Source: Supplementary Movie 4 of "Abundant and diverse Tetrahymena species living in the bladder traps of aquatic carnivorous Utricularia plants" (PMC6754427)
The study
The authors collect Tetrahymena-like ciliates in Taiwan, from the bladder traps of Utricularia plants and from pond water with a baited chamber. They isolate single cells, grow them in proteose-peptone-based medium, identify them by COX1 barcoding, and ask how they live in these habitats.

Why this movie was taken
After watching ciliates in wild bladder-trap samples, the authors also watched cultured Tetrahymena in medium containing animal tissue fibres, to learn about their feeding behaviour. It is a single-panel light microscopy view with no labels, clock or scale bar. No fluorescent marker is described, so the brownish-grey tone should not be read as a reporter. Tetrahymena are pear-shaped single cells that swim with cilia. The species or isolate filmed, the optics, the magnification and the frame interval are not stated. The caption mentions animal tissue fibres but does not point out which structures they are; other filaments are not identified.

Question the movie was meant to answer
How do cultured Tetrahymena behave when animal tissue fibres are present in the medium, and how are the cells distributed and moving over time?

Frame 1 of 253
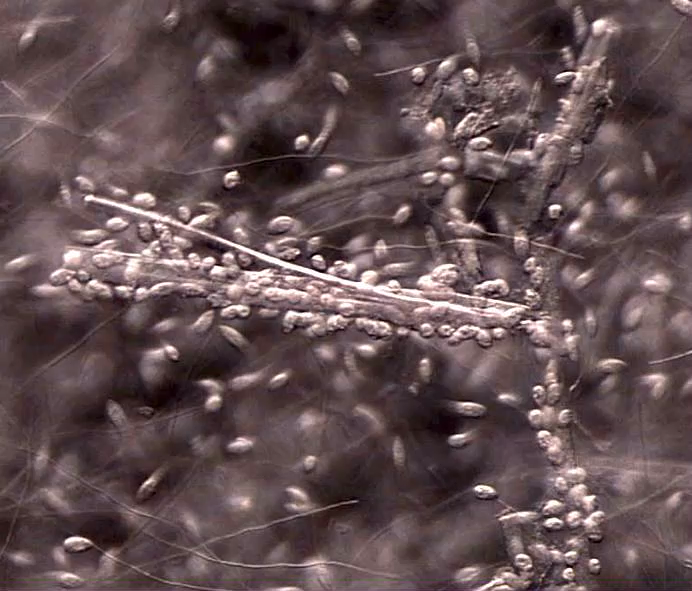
The system is a dense culture of Tetrahymena, single-celled ciliates that feed at the surface of solid material in their medium. Each cell swims by beating rows of cilia, and an oral apparatus near its front sweeps particles into food vacuoles. In other work, Tetrahymena steer toward peptides and amino acids, changing how often they turn, and they secrete lysosomal enzymes that can digest protein outside the cell. Animal tissue could therefore act as both an attractant and a food store, and the movie asks whether cells gather on it and how they move there.

The population is already unevenly distributed: cells crowd shoulder to shoulder along both edges of a thick, frayed bundle and the strand that meets it, probably the tissue fibres, while cells in the surrounding fluid are more scattered. Many of the crowded cells look rounded, perhaps because they are seen end-on with their front ends against the fibre, whereas several free cells show the elongated swimming profile. Thin filaments nearby carry few cells, so a solid surface alone may not be enough to hold them, though their small width could also explain this. One frame cannot separate active feeding from passive trapping or slow drift; persistence and exchange of cells will test that.

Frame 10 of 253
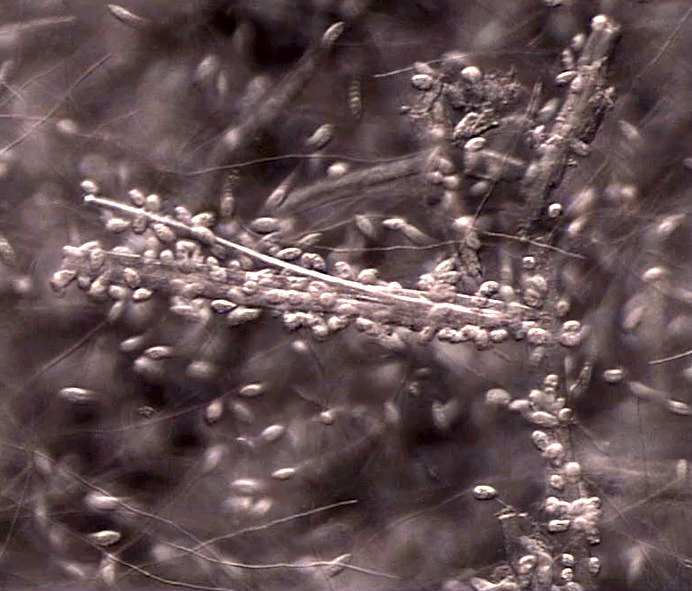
The Tetrahymena move under their own power, and those on the fibre behave differently from those in open fluid. Below the bundle, neighbouring free cells travel in opposite directions while the bundle and thin filaments stay put; bulk flow would carry them the same way, so this argues against passive drift as the main cause of movement. One elongated cell swims up to the bundle's lower edge.

Cells on the bundle mostly shift and turn in place. The row on its lower edge near the junction with the other strand largely persists, whereas the row toward the free end loosens and rearranges. The crowd therefore seems to be held by short-range, reversible contact, probably with cells pressing or probing for food. In other work, cilia of T. pyriformis that touch a wall almost stop beating while the rest keep pushing, which holds the cell against the surface without food [PMC6284593]. Dissolved nutrients could add to this: attractants make Tetrahymena turn less often [PMC3226668], so cells would run straighter toward the tissue. Uptake into food vacuoles cannot be resolved, so feeding remains an inference.

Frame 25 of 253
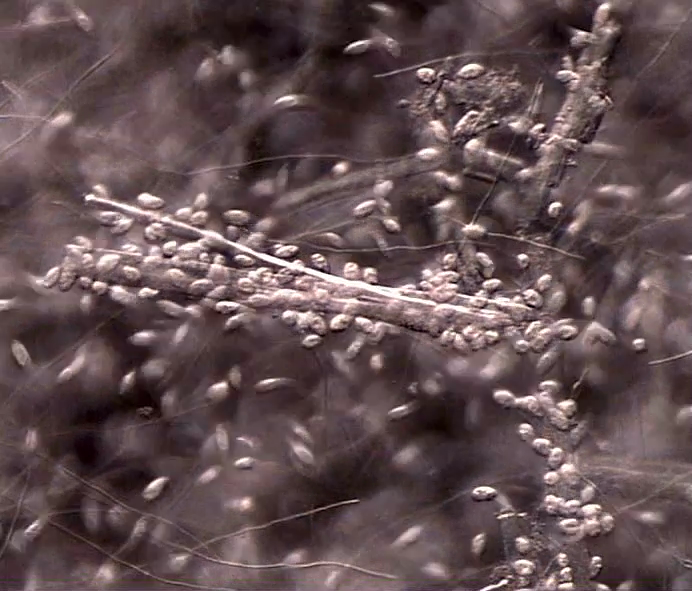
The crowd on the fibres outlasts the precise arrangement of its cells, as expected if Tetrahymena are retained by renewable contact rather than fixed attachment. Below the bundle, the free swimmers have almost all changed position; one travels toward the bundle's free end, then curves upward, so it steers as it swims. Over the same interval the bundle and the strand beneath it stay heavily occupied.

Along the lower edge some elongated cells lie nearly parallel to the surface and seem to slide along it, and the row near the junction, previously largely intact, is now reshuffled and partly broken up. A few cells remain almost in place, including two on the ragged clump and one at the tip of a small side fibre, a thin filament projecting from the lower strand.

The cilia facing the fluid probably press cells against the tissue and drive this creeping, as in the wall-sliding known from T. pyriformis, where body shape and stalled contact cilia are enough [PMC6284593]. Net recruitment is not evident, and ingestion is still unresolved, so the retention fits foraging without proving it.

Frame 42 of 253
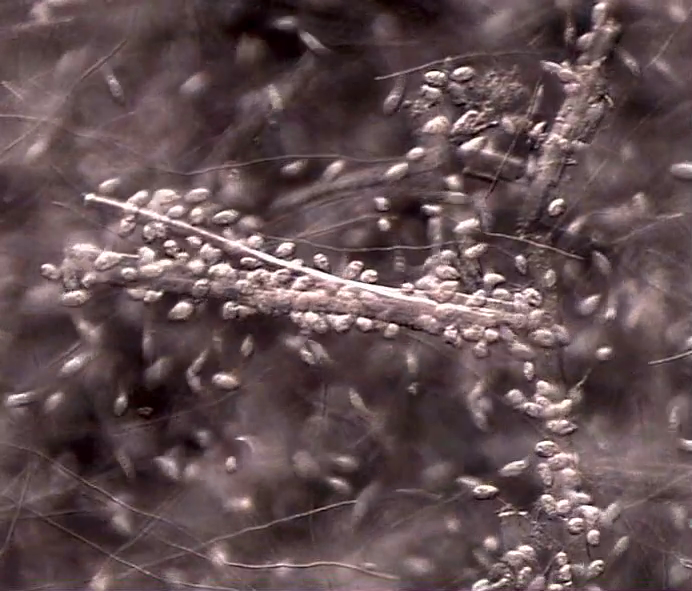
The Tetrahymena crowd now shows turnover, as cells leave parts of the tissue while others stay. Near the bundle's free end, at least two elongated cells appear to peel off the lower edge, one almost perpendicular to it, and move out of focus into the fluid; they could instead be swimmers passing close beneath. The crowd at the tip thins, exposing frayed material with only a few cells left.

Elsewhere the association holds. Cells midway along the lower edge close into a tighter row, the strand below the junction stays crowded, and the ragged clump gains a cell or two. The cell on the small side fibre has barely moved, and another beside the pale, straight fibre also keeps its place, so individual stays vary widely.

A balance of arrivals and departures would maintain such a crowd without adhesion. Stays are probably longer where more nutrient leaks or where crevices hinder swimming; these frames cannot separate the two, nor show ingestion.

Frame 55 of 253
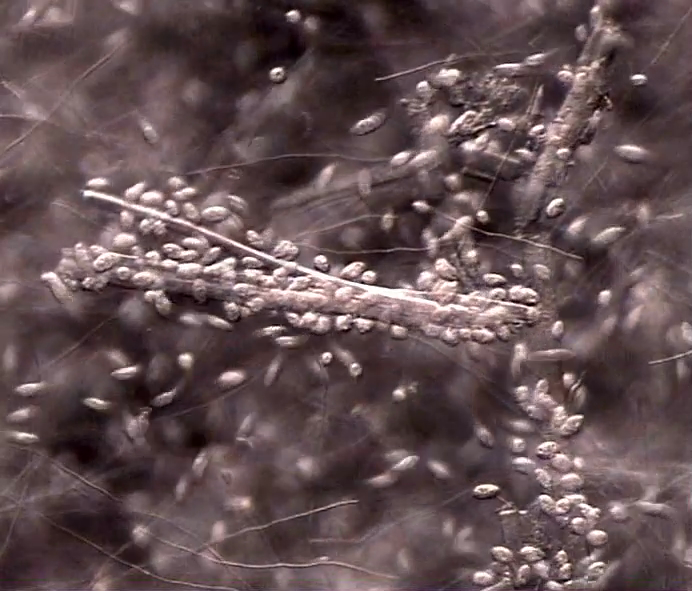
The Tetrahymena keep exchanging between the tissue and the fluid, and some patrol the edge in between. Under the outer half of the bundle, a plump cell lengthens in profile as it glides just below the edge toward the junction. A second cell comes to lie almost end to end with it. The change in profile probably reflects a turn, supporting the idea that many rounded cells are seen partly end-on. At the free end, a cell pivots to a steeper angle while staying beside the frayed tip.

Several elongated cells now lie just below the middle of the bundle, pointing in different directions, but arrivals and departures cannot be separated. The junction loses some cells along its lower side, while the gap between the bundle and pale fibre stays packed and the lower strand remains occupied. The cell on the small side fibre still hardly moves.

Ciliary swimming close to the surface could let cells sample sites before pausing. Local nutrients or shelter could both prolong those pauses, and ingestion remains unseen.

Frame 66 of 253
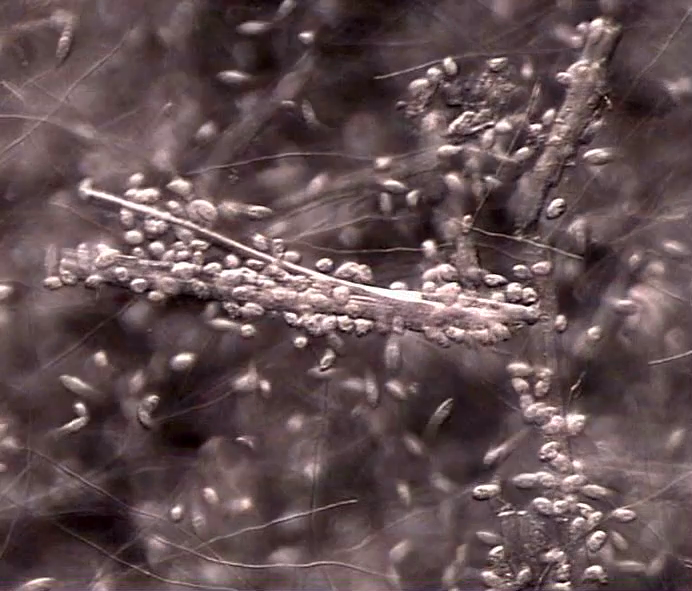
The Tetrahymena keep trading places on the tissue without clearing it, and one departure is now fairly well resolved. Above the pale fibre, a rounded cell lingers at the crowd's outer edge, then shows an elongated profile and moves away toward the junction side, quickly compared with its earlier pause. This probably reflects reorientation followed by swimming, so release seems to need only a turn. A large neighbour does the reverse: its oval outline becomes nearly circular while it stays put, strengthening the view that rounded cells can be swimmers seen end-on.

Below the bundle, the nearly end-to-end pair continues toward the junction for much of the interval, consistent with ciliary swimming guided by the surface. The tight row midway along the lower edge and the lower strand stay occupied, and the cell on the small side fibre barely shifts.

Occupancy persists despite exchange, which fits repeated visits to food, but shelter or mechanical hindrance could also prolong stays. Ingestion remains unseen.

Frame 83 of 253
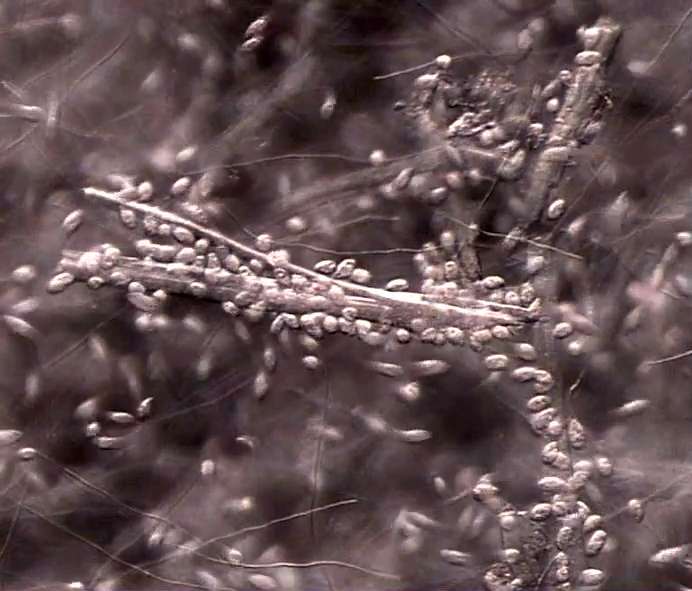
The *Tetrahymena* keep redistributing over the tissue, and the free end gives the clearest release so far. An elongated cell lying across the frayed tip tilts, backs or swims clear, and moves off toward the end of the pale fibre, while its neighbours at the tip stay. Above that fibre, the large rounded cell loses its circular outline, becomes longer and less sharply focused, and is no longer distinct. It probably turned and moved in depth, consistent with the end-on reading.

Other cells maintain contact. On the outer lower edge, one cell swivels until it lies along the surface, and more bare fibre shows above it. Near the junction, the row opens into more separate cells, and a file of cells now nearly bridges the earlier gap to the lower strand, perhaps because ciliary swimming follows the surface. The cell on the small side fibre remains.

Loss and gain in different places suggest local exchange rather than a clear net build-up. Food cues or shelter could explain it, and ingestion remains unresolved.

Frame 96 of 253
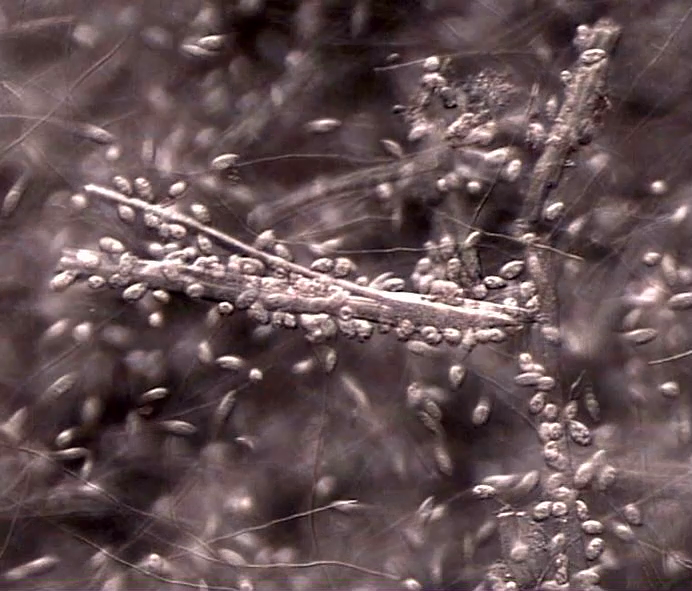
The *Tetrahymena* continue to exchange at the tissue, and open fluid now shows that rounding is not specific to contact with it. Below the bundle, two elongated swimmers converge into a V, then separate; one keeps its long profile while the other becomes small and round, probably turning end-on. A round outline therefore shows orientation, not attachment or feeding. Their meeting may be only overlap at different depths.

On the outer lower edge, the elongated cell seen earlier blurs and is replaced by separate oval cells, while two cells near the tip hold position. The upper strand loses some cells along its middle and the lower strand stays crowded. At the tip of the small side fibre, the long-stationary cell keeps its place while blurred swimmers cross in front of or behind it, so passing neighbours do not dislodge it.

Free swimmers cover only a few body lengths here. *Tetrahymena* about 50 µm long can swim near 500 µm per second in other work [PMC8531007], roughly ten body lengths per second, so at that speed the interval would last well under a second and these "persistent" contacts may be brief pauses. Ingestion remains unresolved.

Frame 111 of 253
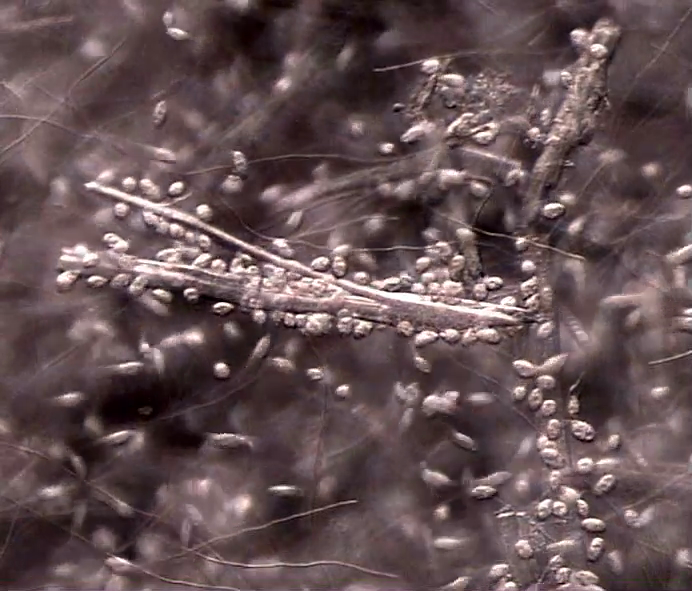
The *Tetrahymena* now show their two behaviours side by side: swimmers cross the fluid while many cells on the tissue hold their sites. Several cells beside the lower strand, and three above the outer pale fibre, barely shift, although most free cells around them have changed position. Such selective pausing continues to argue against passive drift, and suggests local contact or food cues slow particular cells.

Below the bundle, one elongated swimmer climbs steadily to just under its lower edge, slowly at first and then faster, a likely approach though contact is not seen. Nearby, another free cell shortens into a round profile with little displacement, supporting the end-on reading. On the lower edge, a rounded cell becomes oval while staying put, so tissue-held cells can pivot without leaving.

The frayed outer bundle shows more bare surface as its cells reshuffle, but the crowd as a whole neither grows nor clears. Nutrients or shelter could hold them, and ingestion remains unresolved.

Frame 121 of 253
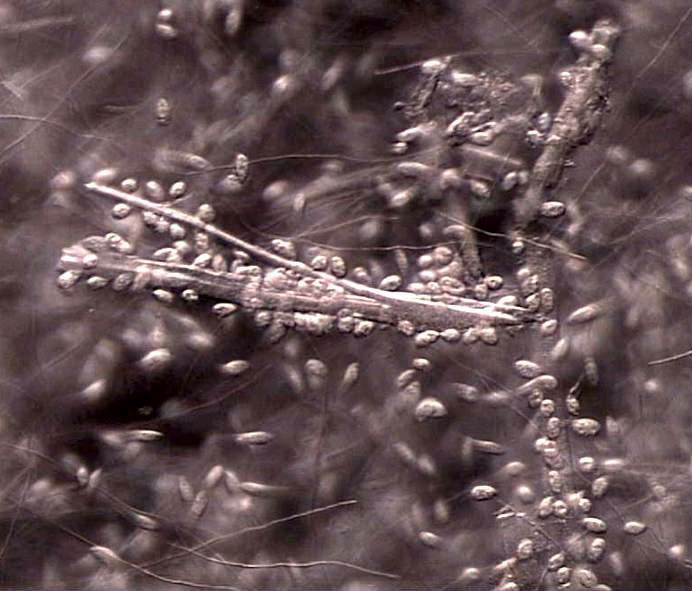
The *Tetrahymena* now give the best candidate for an arrival at the tissue. The elongated swimmer that was climbing toward the bundle reaches the underside of the packed row and shortens in profile. It probably turned as it met the surface or its neighbours, which would let ciliary thrust hold it against them, although it is slightly out of focus and could lie below the row. How long it stays cannot be judged, because the recording then nearly repeats one image for the rest of the interval.

In the fluid, the small round cell becomes oval again with little displacement, so its rounding was a passing change of orientation. On the outer lower edge and above the pale fibre, several cells hold their sites while swimmers still move early in the interval, and the crowd neither clearly grows nor clears.

The apparent stillness of every cell late in the interval is that repeated image, not shared stopping. Whether food or crowding stopped the arriving cell is unclear.

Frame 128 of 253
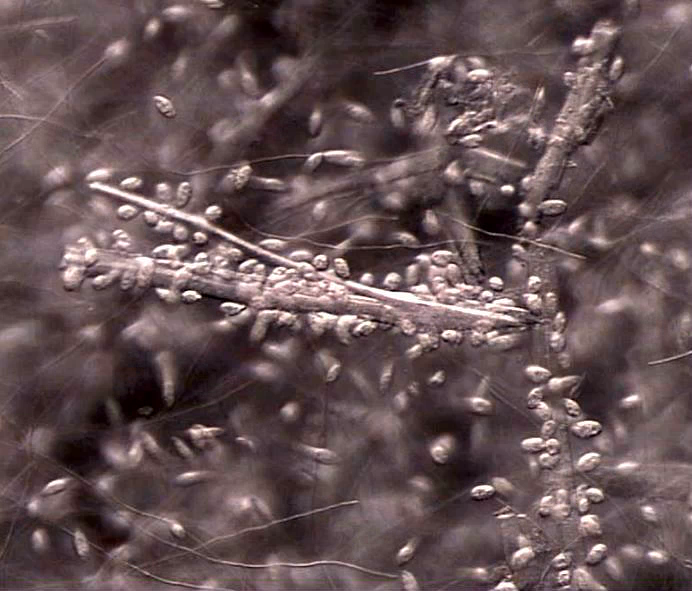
The *Tetrahymena* keep their hold on the tissue while the swimmers around it turn over. All the change falls in one abrupt jump after a repeated image, so an unknown stretch of time was probably lost. Across it almost no free cell below the bundle can be matched to its earlier position, yet the three cells under the outer lower edge, the cell beside the upper strand and several along the lower strand have barely shifted. Residents thus outlast a gap long enough to replace the swimmers, which further weakens passive drift and suggests that contact slows or retains particular cells.

Retained cells still pivot. Above the outer pale fibre, one of three persistent cells is now longer in profile and stands more steeply against it. Under the middle of the bundle, an elongated cell projects downward with one end at the packed row, a pose that fits ciliary thrust pressing a cell into the surface; it lies close to where the climbing swimmer arrived, but its identity cannot be followed across the gap.

High above the pale fibre, a cell apparently away from tissue has tilted almost in place, so pausing may not require visible tissue. The crowd neither clearly grows nor clears, and ingestion remains unresolved.

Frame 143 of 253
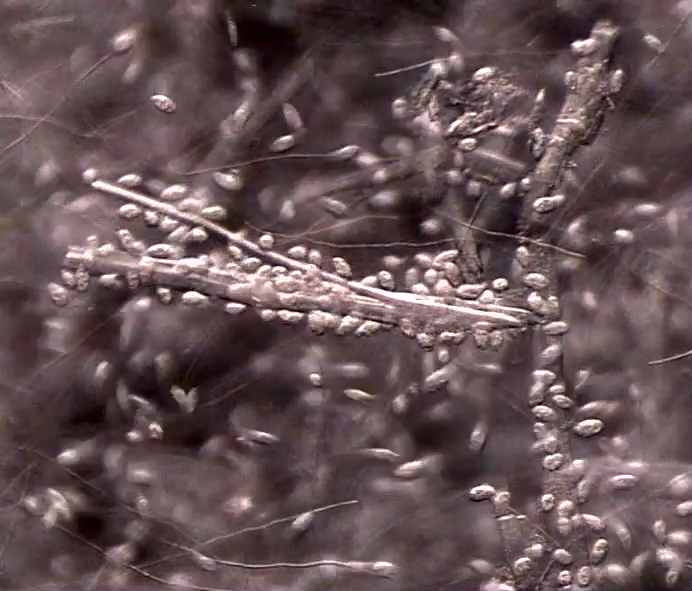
The *Tetrahymena* crowd renews itself cell by cell while some residents keep their sites. For most of the interval the recording repeats images, with only a few small real steps, so the quiet is not biological. Then nearly all swimmers and many tissue cells change arrangement at once while the fibres stay fixed; recording time was probably lost again and this is not a burst of activity.

Across that gap, the frayed tip loses much of its cluster and bares its surface. The cells projecting down from the middle of the bundle are replaced by a row lying mostly along its edge, and the gap beside the pale fibre stays packed. The cell on the small side fibre and the one high above the pale fibre hold position; the latter shows again that long pauses occur without visible tissue.

Below the bundle, two swimmers form a heart-shaped pair. They could be conjugating, but this nutrient-rich medium makes that less likely, and simple overlap is enough to explain it. Departures at the tip cannot be followed individually, and ingestion remains unresolved.

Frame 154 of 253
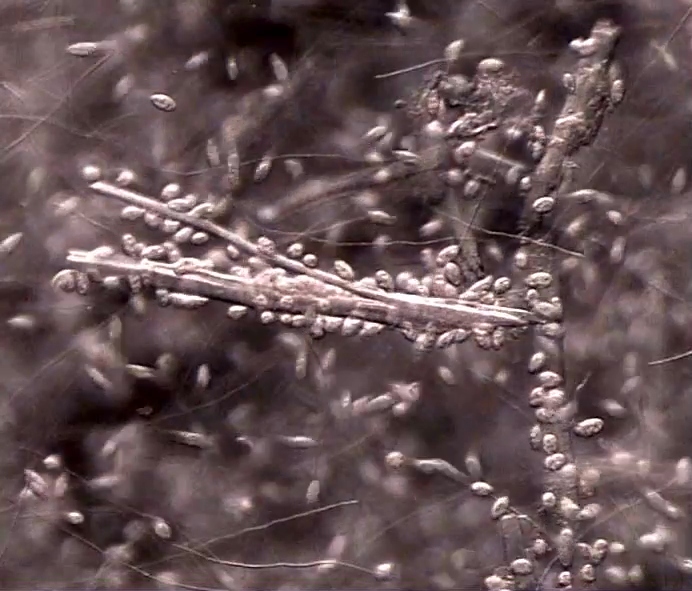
The heart-shaped pair below the bundle comes apart into two independent *Tetrahymena*. A gap opens between them, then one swings nearly level and draws back toward the free end while the other stays upright, so they were touching briefly or overlapping in depth. This removes the support for conjugation, in which partners stay joined for hours in other work.

Just beneath them, a compact cell lengthens in profile and then swims steadily toward the junction side, again the turn-then-travel sequence expected if round outlines are end-on views.

On the tissue, an oval cell under the outer lower edge hardly moves while its outline seems to stretch toward the neighbour on its free-end side. A second, blurrier cell probably lies across that gap, in contact with it or at another depth. The frayed tip bares more fibre above, while a few cells remain below it. The lower strand stays occupied, and the cell on the small side fibre and the one high above the pale fibre barely move. Exchange therefore continues without clear net gain, and ingestion remains unresolved.

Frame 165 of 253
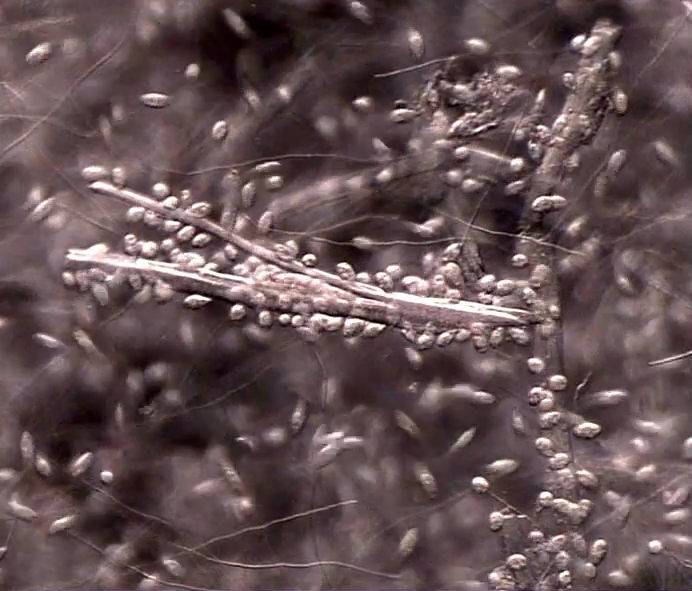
The *Tetrahymena* crowd is still exchanging with the fluid, and the inner part of the pale fibre now gives a likely departure. An elongated cell emerges above it and rises almost perpendicular to the surface until clear fluid separates the two. Its lengthwise path fits ciliary swimming, although it could have come from behind the fibre. Below the bundle, another elongated cell swims steadily away while the row above it stays packed, so one cell can leave without its neighbours.

Residents still pivot. The cell at the tip of the small side fibre turns from oval to round without leaving, and the one high above the pale fibre swings level. On the outer lower edge, the two overlapping cells separate: a compact, pointed oval keeps its place while the blurred one draws back toward the free end and rounds up beside the bundle.

Lower in the fluid, one former pair member meets other swimmers, probably another chance overlap. Net occupancy shows no clear change, and ingestion remains unresolved.

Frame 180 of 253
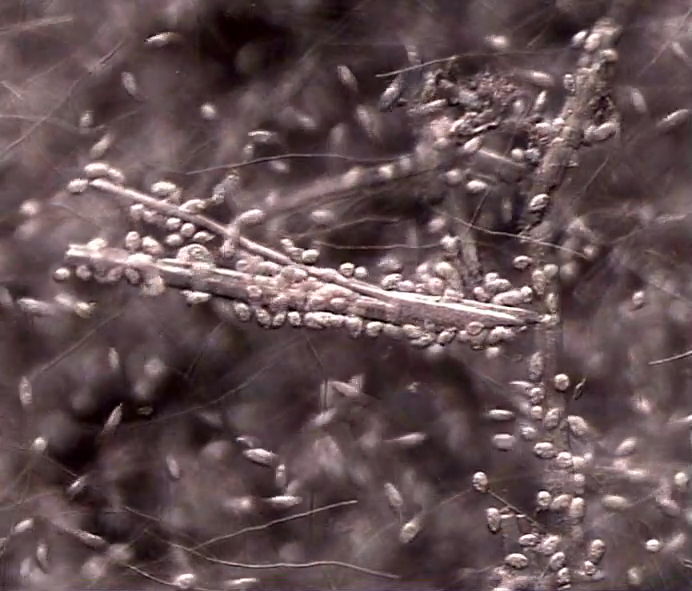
The *Tetrahymena* crowd exchanges cells in both directions at its outer end. An elongated swimmer approaches the tip of the pale fibre, meets it and stays there as a compact oval, the clearest arrival since the climbing swimmer. Meanwhile, a blurred cell beneath the bundle's frayed tip appears to drop into the fluid, though crossing swimmers make its origin uncertain.

Below the bundle, a bright, round cell first lengthens in place, then moves off along its new axis, again turning before it travels. A neighbour climbs steadily along its own long axis toward the tissue, as expected for ciliary propulsion. The cell long paused high above the pale fibre now tilts steeply and shifts about a body length, so it was not permanently stuck.

The middle row stays packed, while some cells beside the lower strand now lie clear of it. A large round cell between the fibres shows internal texture, but food vacuoles cannot be told from other organelles or overlapping cells, so ingestion remains unresolved.

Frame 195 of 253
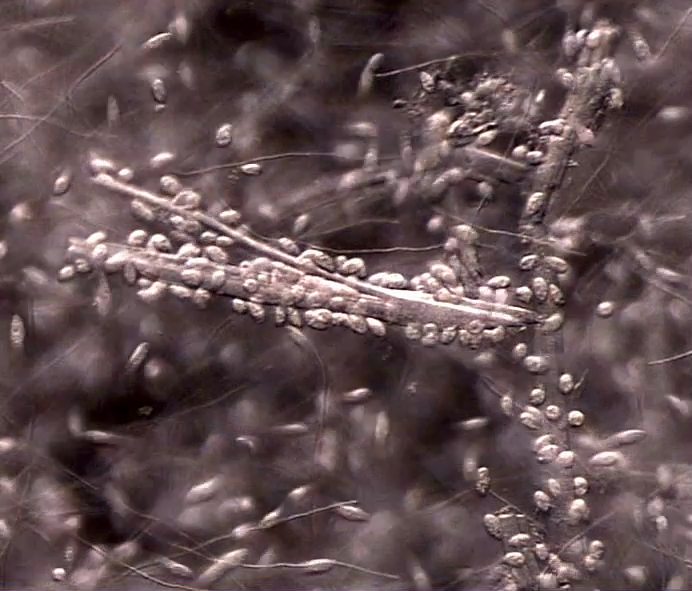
Swimming *Tetrahymena* are still being delivered to the tissue from open fluid. Below the outer half of the bundle, two elongated cells climb one behind the other, each roughly along its own long axis, as expected for ciliary propulsion. The leader ends just beneath the frayed tip, though contact is not seen. Their shared heading might reflect attraction to leaking nutrients, but two cells could align by chance. Their advance comes in steps matched by changes elsewhere, again suggesting uneven frame timing.

On the tissue, the recent arrival is no longer at the pale fibre's tip, so its visit was probably short. More cells stand out over the outer bundle and in the gap beside the fibre, which may be a local gain, although a slight focus change could have revealed cells already there. The inner lower row loosens and opens a gap, while the lower strand stays occupied. The cell on the small side fibre narrows in profile without leaving, another pivot in place. Ingestion remains unresolved.

